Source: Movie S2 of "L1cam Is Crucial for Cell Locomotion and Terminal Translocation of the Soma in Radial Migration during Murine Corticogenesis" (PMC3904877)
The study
The authors put shRNA plasmids into the embryonic mouse forebrain by in utero electroporation at E13.5, culture 200 µm coronal brain slices, and film young neurons to test what L1cam does in radial migration.

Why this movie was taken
It shows neurons expressing shRNA against L1cam (shL1) in the region from the intermediate zone (IZ) into the cortical plate (CP); a companion movie shows neurons with a scrambled control shRNA. For the IZ experiments, slices were prepared at E14.5, one day after electroporation, and cultured for up to three days. The shRNA vector also carries hMGFP, so transfected cells fluoresce; here the signal appears dark on a light background. Single panel. By the general methods, each frame merges about 20 confocal Z-sections, taken every 10 min; the interval is not stated for this clip and no clock is visible in the frames shown. A scale bar is drawn in the first frame, length not given. The IZ and CP are not labelled.

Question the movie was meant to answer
How do the cell bodies and processes of L1cam-shRNA neurons behave over time in this region, and do the cells change position?

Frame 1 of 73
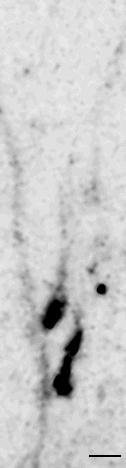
Young excitatory neurons born near the ventricle cross the IZ into the CP, and here a few of them carry shRNA against L1cam. In other work, such neurons change from multipolar to bipolar shape, extend a leading process toward the pia along radial glial fibres, and move in steps: a swelling forms ahead of the soma, the centrosome enters it, and microtubule motors and actomyosin bring the nucleus forward. This travel needs adhesion that grips and releases. L1cam, a surface adhesion molecule linked to the cytoskeleton through ankyrin and other adaptors, could contribute to that grip, so the movie asks whether cells depleted of it still extend processes and advance.

At the start, the hMGFP-filled cells are already elongated along one shared axis, consistent with bipolar, radially oriented neurons. One compact soma tapers into a thin, faint process that I take to be its leading process, which would put the pia ahead of it. Beside and behind it, a rounded body joins a spindle-shaped one through a narrow neck; this could be one neuron with a dilated proximal process or two neurons in contact. Faint parallel strands are probably labelled radial glial fibres or neurites of other neurons. One frame cannot show whether any cell is moving.

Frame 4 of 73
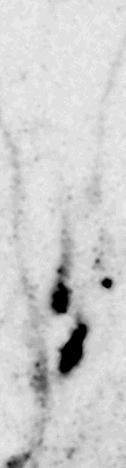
Both L1cam-shRNA neurons bring their cell bodies forward, so depletion has not abolished somal movement. In the lower neuron, the rounded rear body moves up progressively over three intervals while the front of the thick region barely advances. The neck disappears and the cell becomes a shorter, broader spindle. This fits nucleokinesis: the nucleus and soma enter a dilated proximal process, probably pulled by dynein on microtubules and helped by actomyosin contraction at the rear. It favours my earlier one-neuron reading, although two overlapping cells remain possible.

The upper soma makes most of its advance in the first interval, then nearly stops. Its proximal process stays thickened, with a small bright varicosity just ahead of the soma, perhaps a swelling preparing the next step. Faint cells and strands beside the neurons hold their places, so these advances are not slice drift. Whether these steps add up to normal migration is still open.

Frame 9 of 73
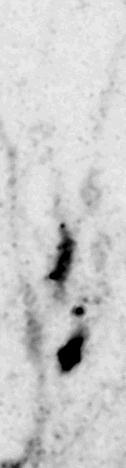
The upper L1cam-shRNA neuron completes a two-phase step, as migrating neurons do in other work. Its soma first holds almost still while the proximal process ahead thickens and fills, beyond a narrow neck. The soma then shrinks as the swelling grows, and in the last interval the rear jumps forward, leaving a faint trailing remnant. The nucleus has probably squeezed through the neck, pulled by dynein and pushed by rear actomyosin. A short side protrusion stays nearly in place as the soma draws up to it, so it may be a temporary attachment.

The lower neuron stalls: its rear stays put while its front briefly lengthens, then retracts and the cell broadens. In the strand beside it, a dim swelling advances steadily, so this strand probably includes another migrating neuron.

The small round body moves rearward, against the neurons, while the faint cells near its path stay in place. It therefore moves on its own and may be a motile cell fragment or debris carried by another cell.

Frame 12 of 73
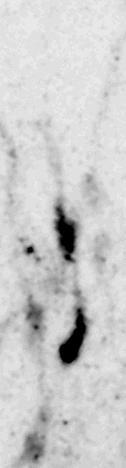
The lower L1cam-shRNA neuron ends its stall by pushing its proximal leading process forward again. The process extends mostly in the first interval, then holds and thickens, with a thin faint extension beyond it, while the rounded rear creeps up only slightly. This looks like the loading phase before another somal step: microtubules and cytoplasm probably fill the process before the nucleus follows.

The upper neuron keeps advancing in smaller steps. Its side foot and trailing remnant are lost or pulled in, leaving a small knob at the rear, consistent with adhesion release and rear contraction. A thin leading process is now clearer ahead of it, so depletion has not prevented these cells from keeping a polarized, bipolar form.

In the neighbouring strand, the dim soma advances slowly and another compacts as it comes into view behind it, supporting several cells sharing this path. The small round body probably reverses and crosses sideways behind the upper neuron, outpacing the somata; it may be debris carried by a motile cell, perhaps microglia.

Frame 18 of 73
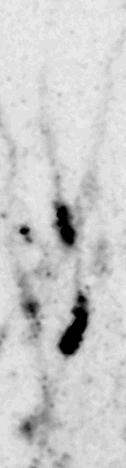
Both L1cam-shRNA neurons slow down, and leading-process growth is now largely uncoupled from somal travel. The upper cell's thin process becomes traceable progressively farther toward the presumed pia, so it is probably elongating, although better filling or focus could add to this. Its soma front barely moves while the rear is drawn in and the knob disappears, leaving a more compact body. Rear actomyosin contraction with adhesion release would explain this. A brief bump near the front appears and is resorbed, showing that the cortex stays active.

The lower neuron thickens its proximal process until about midway, then that region thins and becomes beaded. Its rear creeps forward early, then stops, and a bulge on its flank flattens. My expected nuclear step therefore has not followed; the swelling was either unproductive or is still being remodelled. Such pauses also occur in normal saltatory migration, so this movie alone cannot assign them to L1cam loss.

The rearmost dim cell in the neighbouring strand still edges forward, while faint cells on the other side hardly move, arguing against large slice drift.

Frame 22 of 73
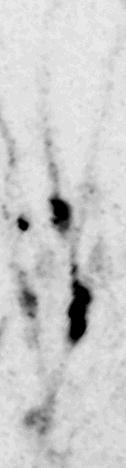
The lower L1cam-shRNA neuron resumes travel, so its beaded proximal process was being remodelled rather than abandoned, as I had left open. That region first fills into one continuous body while the rear edges up only slightly. The rear then advances faster over the last two intervals, the front broadens and the cell straightens along its leading process. The nucleus, hidden by the saturated hMGFP, has probably moved into the filled region. The leading process becomes clearer as far as the upper cell, and a thin trailing process appears behind, so the neuron keeps its bipolar form.

The upper neuron moves its front only at the start, then its rear is drawn in and the soma rounds up. Its leading process persists and its base fills, probably rear contraction and loading before another step.

In the neighbouring strand, both dim somata edge forward while the faint cells opposite stay put, which again argues against slice drift. Depletion still permits stepwise travel; without the control, its speed cannot be judged.

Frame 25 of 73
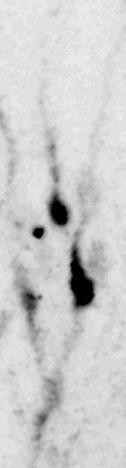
The lower L1cam-shRNA neuron completes the somal step it had loaded for. In the first interval its two-lobed body collapses into one: the bulk of the cell gathers into the front lobe, which bulges to one side, and the rear drops to a dim tail. Over the next two intervals that tail thins into a faint trailing process, while the soma only edges forward. The nucleus has probably passed into the front lobe, with actomyosin contraction and adhesion release clearing the rear. The base of the leading process then fills and widens into a tapering cone, so loading for another step appears to begin almost at once.

The upper neuron pauses. Its soma stays in place, smoothing into a compact teardrop with its leading process intact, so the two cells step independently.

The rearmost dim cell changes from a lobed body into a slender spindle and extends forward along the shared path, consistent with polarization, though a change of focal depth could contribute. The dim soma ahead of it holds position and puts out a short side protrusion in the last frame.

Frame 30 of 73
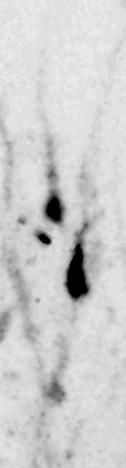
The lower L1cam-shRNA neuron shifts from its rapid step to slow creeping while it remodels its leading process. Its flank bulge is gradually absorbed and its rear edges forward, mostly after the first interval, turning the body into a smooth teardrop; rear contraction probably packs nucleus and cytoplasm along the axis. The filled cone ahead hardly advances. Instead, its thin process becomes traceable farther at first, then forks near its end. The branches may be sampling different adhesive paths, as leading processes do in other work, though a crossing neurite could mimic a fork.

The upper neuron makes no lasting advance: its soma keeps a teardrop shape while the base of its leading process fills, perhaps loading another step.

The rearmost dim cell gathers its rear lobe into its front, leaving a compact soma behind two forward processes, consistent with nucleokinesis. The dim cell ahead loses its side protrusion, elongates forward and fades, perhaps partly leaving focus. Depletion therefore still permits somal translocation and process remodelling.

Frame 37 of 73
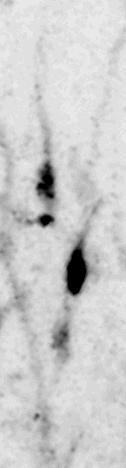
The upper L1cam-shRNA neuron leaves its pause and shifts its contents forward. The soma first rounds up while a swelling gathers ahead of a narrow neck. It then draws out into that process and becomes patchy, and its bulk ends up in a lobed front body, leaving a round knob behind. This resembles the nuclear step I expected, with a delayed rear, but the uneven dimming could also mean fragmentation or injury. The persisting leading process argues against collapse. The knob may be retained cytoplasm or the small round body, which faded just before the knob appeared and could have returned against the cell.

The rearmost dim neuron holds, then makes its clearest advance, compacting and travelling up behind the lower neuron, probably along a shared guide.

The lower soma barely moves, becoming a smooth spindle. Its forked tip resolves into one straight process that extends farther forward, consistent with selecting one branch. Process growth and somal movement thus remain separable, and both continue under L1cam depletion.

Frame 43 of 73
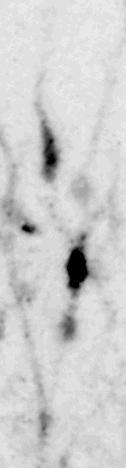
The upper L1cam-shRNA neuron completes its somal step, which weakens the injury reading I had left open. Its lobed soma first gathers into a smooth oval behind a small swelling and narrow neck. Swelling and soma then fuse into one elongated body, which tapers forward while its rear dims and is drawn up, consistent with nucleokinesis plus rear contraction. The far end of its leading process becomes hard to trace, through shortening or loss of focus.

The rear knob separates and drifts backward and sideways, changing shape, so it is not a persistent trailing process; it is probably the returning small body, though shed cytoplasm remains possible.

The lower soma stays nearly in place while its long leading process fades to a short, beaded stub, from which two faint arms diverge by the end. The branch it seemed to select was therefore not stably held, and the cell may be probing new paths, though crossing neurites could mimic the arms. The dim neuron behind first draws in its tail, then creeps closer. In the neighbouring strand, another cell holds position as its long forward process grows clearer. Pausing and process loss also occur in normal migration, so neither can yet be assigned to L1cam depletion.

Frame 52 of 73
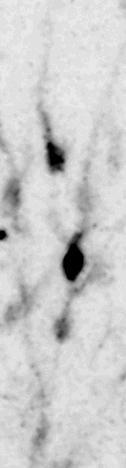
The lower L1cam-shRNA neuron replaces weak, diverging forward arms with a single leading process, while its soma hardly advances. Early on, two thin arms, each about one scale-bar length long, spread from its stubby front. The arm on the side away from the upper neuron fades. The other stays faint and points toward the upper cell's rear, so it may be that cell's trailing process rather than a branch. Between them a process thickens and tapers toward the presumed pia. Microtubules and cytoplasm have probably been committed to it, perhaps loading another step. The lower rear is drawn up slightly, leaving a compact diamond-shaped soma.

The upper neuron stops and consolidates: its filled front thins while its bulk gathers near the rear, leaving a compact soma with almost no further gain. Its rear stays where the last step brought it, so that advance is kept. Its thin process is traceable far toward the presumed pia again, so the earlier fading may have been one of focus.

The dim neuron behind stalls, but a forward process now seems to bend around the lower soma. In the neighbouring strand, a dim soma gathers and edges forward. The small body, repeatedly changing between one lobe and two, moves sideways to the field edge, independently of the neurons. Process dynamics thus persist under depletion, while somal progress is slight.

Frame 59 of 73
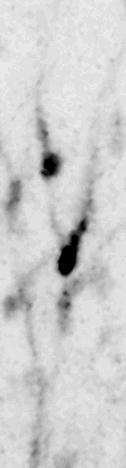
The lower L1cam-shRNA neuron commits to the process it kept and loads it, as I suggested, but has not yet completed a somal step. Its leading process lengthens and becomes beaded, then its base fills until the narrowed soma flows into it without a clear neck. The rear edges up only slightly, so cytoplasm, probably with microtubules and centrosome, has moved ahead of most of the soma; the saturated hMGFP hides the nucleus.

The upper neuron does the opposite: its angular soma rounds up, shrinks and slips about a quarter of a scale-bar length rearward while its proximal process thins and dims. This suggests weakened forward traction, though photobleaching, focus loss or declining health could contribute. The thin fibre between its rear and the front of the lower soma persists and becomes clearer; it could be a trailing process or a side branch of the lower cell.

The dim neuron behind ends its stall, stretching first and then shifting its bulk forward, while a spindle-shaped cell farther back in the neighbouring strand slips slightly rearward. Neighbours moving in opposite directions argue against slice drift as the whole explanation. Stepwise behaviour therefore persists under depletion, but unevenly between cells.

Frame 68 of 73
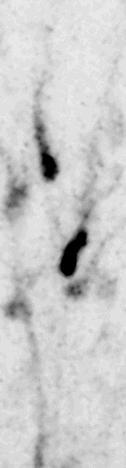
The lower L1cam-shRNA neuron completes loading without a lasting somal advance. Its beaded proximal process fuses with the soma into one thick, smooth body, mostly in the first few frames. The front then draws back slightly and later bends and narrows, while the rear stays almost in place. The nucleus may have shifted forward inside this body, but saturated hMGFP hides it. Contents thus move ahead without rear release, probably because traction and rear contraction are not yet coordinated.

The upper neuron regains a tapered form: its soma narrows into a teardrop as the leading-process base progressively fills, but it does not advance. This recovery weakens my earlier suggestions of photobleaching and declining health, and suggests cytoplasm is again being loaded forward.

The dim neuron behind draws in its tail and gathers into a compact body close behind the lower soma, then stops. Under depletion, polarity and remodelling continue here, but neither brightly labelled soma makes clear progress.

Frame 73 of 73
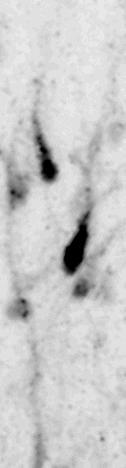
The lower L1cam-shRNA neuron couples its loaded process to the soma again as the movie ends. Its bent body first pinches into a front swelling and a rounded rear joined by a neck. The neck then fills, leaving a teardrop whose front tapers into a beaded leading process. In the last interval the bulk shifts forward and the rear narrows and edges up. This fits the start of nucleokinesis with rear contraction, so the poor coordination I suggested was probably temporary; the saturated hMGFP still hides the nucleus.

The upper neuron loads without travelling: its soma draws out, then rounds into a smaller rear body as the proximal process fills, with its rear fixed.

The dim neuron behind the lower cell becomes rounder but hardly advances.

Across the movie, L1cam-depleted neurons keep bipolar form, remodel processes and make some somal steps, but late progress is slight. Whether depletion slows them requires the control movie.

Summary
Migrating cortical neurons extend a leading process toward the pia, load cytoplasm into it, then bring nucleus and soma forward, probably using microtubule motors and rear actomyosin with adhesion turnover (PMC5532600, PMC7490296). The L1cam-shRNA neurons here keep this bipolar, stepwise behaviour. Times assume 10 min per frame, which is not confirmed for this clip.

The upper neuron moves most in frames 1–12 (0–1 h 50 min), about 2.5 scale-bar lengths. It gains about 0.8 more by frame 30 (4 h 50 min), then about 1.7 in a second burst that is over by about frame 46. It holds that gain, slipping slightly rearward by frame 73 (12 h).

The lower neuron moves about 0.8 length by frame 12 and two more by frame 30, with a clear somal step at frames 22–25. Afterwards it mostly remodels its leading process, including forking and loading, and gains less than one length in seven hours.

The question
The movie answers this largely. Both bright L1cam-shRNA somata change position, ending about 4.7 (upper) and 3.7 (lower) scale-bar lengths closer to the presumed pia. The faint background shifts by no more than about 0.4 length, so slice drift explains little of this. Movement is saltatory and fades late, in the lower cell after frame 30 and in the upper after about frame 46. Leading processes persist but extend, fork, bead, thin and refill, often without somal advance (frames 30, 42–52, 59–73). Trailing processes are thin and transient (frames 22–25).

In the companion control movie, two bright neurons followed from start to end advance about seven scale-bar lengths on average, against about four here, if bar length and frame interval match. One control neuron barely moves for about 35 frames and then runs, peaking near 2.2 lengths per hour; the fastest comparable run here is about 1.6. Pausing alone is therefore not a sign of L1cam loss. Slower overall progress fits a depletion effect, but two cells per movie cannot establish it. Knockdown is not measured and the IZ/CP border is unmarked; slice ageing or arrival at a new layer could contribute.

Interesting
A dim neuron advances about three scale-bar lengths from frame 30 to frame 73, mostly in bursts at frames 32–37 and 57–64. It outpaces the lower bright cell and stops close behind it. It may carry less shRNA, or simply lie deeper; blockage by the cell ahead is also possible. Confidence is high for the movement, low for the cause. Test by relating speed to reporter level and L1cam staining, with scrambled and shRNA-resistant L1cam controls.

The lower neuron's leading process forks around frames 28–31 and again around frames 42–50, while its soma hardly advances. Forking might reflect unstable adhesion or normal path searching. Crossing neurites could mimic either fork, and one arm of the second may be the upper cell's trailing process. Confidence is moderate. Test by counting branches and pauses against controls, with radial glia labelled.

The small round body changes shape and reverses independently of the neurons before reaching the field edge by frame 52. It may be debris carried by microglia, which occupy the embryonic IZ and clear apoptotic cells (PMC8732885), or a motile fragment. Confidence is high for independent movement, low for identity. Test with a microglial reporter or microglial depletion.

